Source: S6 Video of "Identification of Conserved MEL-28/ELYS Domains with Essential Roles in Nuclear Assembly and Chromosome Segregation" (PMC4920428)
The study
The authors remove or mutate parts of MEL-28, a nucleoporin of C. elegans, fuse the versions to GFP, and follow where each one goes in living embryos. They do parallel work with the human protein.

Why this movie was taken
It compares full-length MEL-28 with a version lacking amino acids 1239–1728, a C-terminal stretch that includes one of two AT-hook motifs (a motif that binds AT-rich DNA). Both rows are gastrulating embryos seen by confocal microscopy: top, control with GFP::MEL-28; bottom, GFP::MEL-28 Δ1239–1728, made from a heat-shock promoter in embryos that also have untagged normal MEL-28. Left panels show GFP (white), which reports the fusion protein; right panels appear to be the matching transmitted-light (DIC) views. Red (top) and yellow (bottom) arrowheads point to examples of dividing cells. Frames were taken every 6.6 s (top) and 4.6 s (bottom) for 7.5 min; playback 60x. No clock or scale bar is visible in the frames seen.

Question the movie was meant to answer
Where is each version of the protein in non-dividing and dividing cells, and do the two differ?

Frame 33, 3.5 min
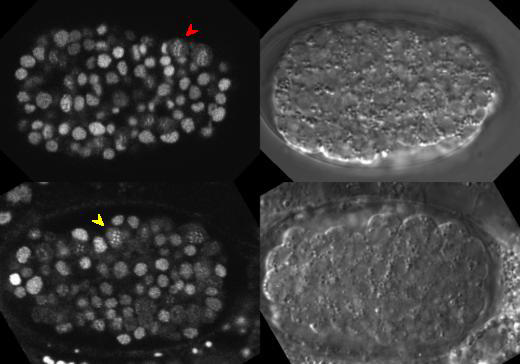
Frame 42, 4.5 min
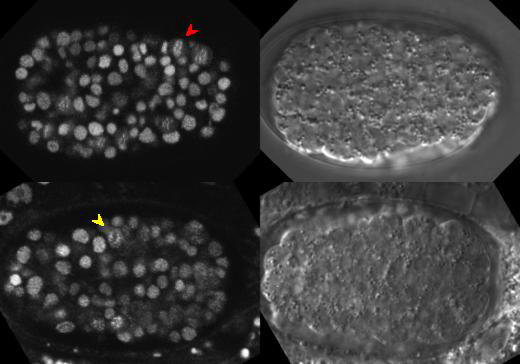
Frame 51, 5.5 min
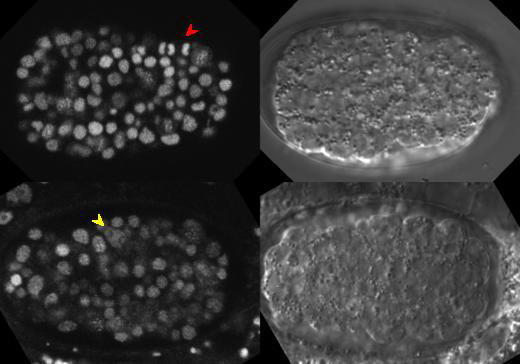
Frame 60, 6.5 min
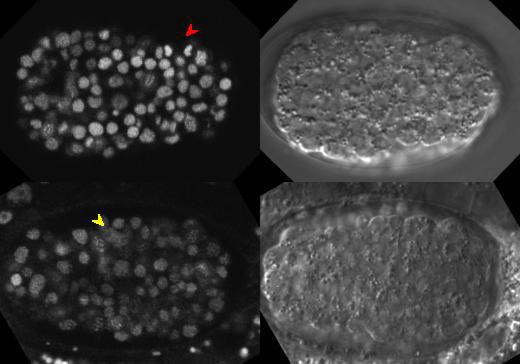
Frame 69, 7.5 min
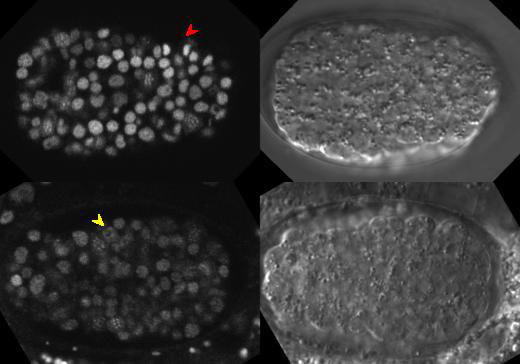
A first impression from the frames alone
A faint ring with a dark centre forms after division without earlier chromatin coating. Seen: from about 6.7 min a small ring with a dark centre appears beside the arrowhead and persists to the end, with only a weak arc on the other side. It begins before the late focus shift. Inference: truncated protein may return to the rim of a re-forming daughter nucleus by binding other pore proteins, bypassing the chromatin-first step proposed for ELYS. Untagged MEL-28 could seed the pores. The dark centre suggests that rim recruitment precedes nuclear import of the truncated protein.

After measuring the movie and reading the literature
Shortened pore protein rims one re-forming daughter nucleus
In one dividing cell of a worm embryo, a nuclear-pore protein lacking its chromatin-binding part leaves the separating chromosomes, which then show as two dark bodies, and later appears as a ring around one of them.

First, the limits. The claim rests on one dividing cell, with a clear ring in one of its two daughters. Chromatin, pores and the role of endogenous MEL-28 cannot be tested in this movie, and raw rim intensity does not rise.

When an animal cell divides, its nuclear envelope is rebuilt around each daughter's chromosomes. ELYS/MEL-28 is thought to land on chromatin first and then bring in other pore proteins. Does MEL-28 lacking its chromatin-binding stretch return to the rim without that landing?

The ring is real. At a fixed centre its rim exceeds its middle by 18.6 +/- 2.9 and its outside by 22.9 +/- 1.4 grey levels in frames 63-69, and by 18.5 and 14.7 just before the focus step. No random position of 2000 matches its smallest joint contrast, although a normalised search did find similar-scoring spots elsewhere.

Its history differs from the first reader's account. Two bright bars, like the paper's metaphase kinetochore lines, part from 4 to 11 px between frames 34 and 46 and then turn into two dark holes in nearly the same places. One hole runs unbroken into the centre of the ring; the other gains only a weak arc. So the dark centre dates from anaphase, is probably daughter chromatin, and 'no earlier chromosome label' holds only after early anaphase. The bars stay bright as they begin to part, which slightly qualifies the legend's 'absent from anaphase chromosomes'; the other marked cell did not resolve this.

Rim or mere outline? Full-length control daughters are solid at this stage, 2 of 2. The N-terminal fragment 1-956_l2m rings clearly in about 3 of 5 labelled daughters, though it stays on chromosomes through anaphase. A fragment without the N-terminus fills 2 of 2 daughters with no ring. These favour a nuclear rim, at about 70%, over cytoplasm outlining dark chromatin.

The result is mostly expected. The paper shows this construct at the interphase rim and states that the N-terminal half suffices for pore targeting, so it must return after mitosis. Untagged full-length MEL-28 is present, so the chromatin-first model is not challenged. A rim before import is already known in worm embryos, and a dark centre of unlabelled chromatin says nothing about import.

What remains new is small: in one cell, loss from the chromosomes followed by a ring suggests that late chromosome retention and rim return may be separable. A histone marker, a second nucleoporin and removal of endogenous MEL-28 would decide it.

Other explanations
1. Cytoplasm merely outlining excluded chromatin (25%). For: holes begin in anaphase inside a bright patch; raw rim does not rise. Against: by f63-69 the border exceeds the outside by 22.9 +/- 1.4; S8, where exclusion alone acts, shows no separate border.
2. Neighbouring nucleus entering at the focus step (about 4%). Against: hole continuous from f48, partner moves the other way; ring contrast already 18.5 at f61-62.
3. Compression or arrow artefact (about 1%). Against: luma ring, absent with the arrow present at f36-46; no random position matches both contrasts.
4. Rim recruitment before import of the truncated protein: not tested. Condensed unlabelled chromatin is dark anyway and no filling phase is recorded.
5. General bypass of the chromatin-first step: not tested. Earlier kinetochore-type label and untagged full-length MEL-28 both leave the usual order open.

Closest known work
Nearest: PMC4920428 (opened, source). Same construct, rim in interphase, kinetochore in metaphase, absent in anaphase, N-terminus sufficient for pore targeting. Left as new: only the timing in one cell of chromosome loss and then a ring. PMC7764596 (opened in part, review): N-terminal domains associate with the Nup107-160 subcomplex, which predicts this route. PMC6499780 (opened in part): ELYS C-terminal peptide binds nucleosomes; no truncation followed through mitotic exit in the passages read. PMC9296133 (opened in part): in C. elegans a complete LEM-2 rim precedes visible NLS import by about 60-80 s, so rim before import is ordinary. PMC11094025 and PMC11217421 seen as search results only.

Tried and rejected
Arrow compression artefact. Focus step as sole cause. Panel-wide ring search: not specific; first version dominated by the arrow. DIC for furrow or nucleus: uninformative. Second example in this embryo: first marked cell fades by f23-26 and the focus jump at f27-28 ends it; its bars do not resolve into a clear separating pair; other lattice-bearing cells do not clearly exit mitosis. Import order: no filling phase.

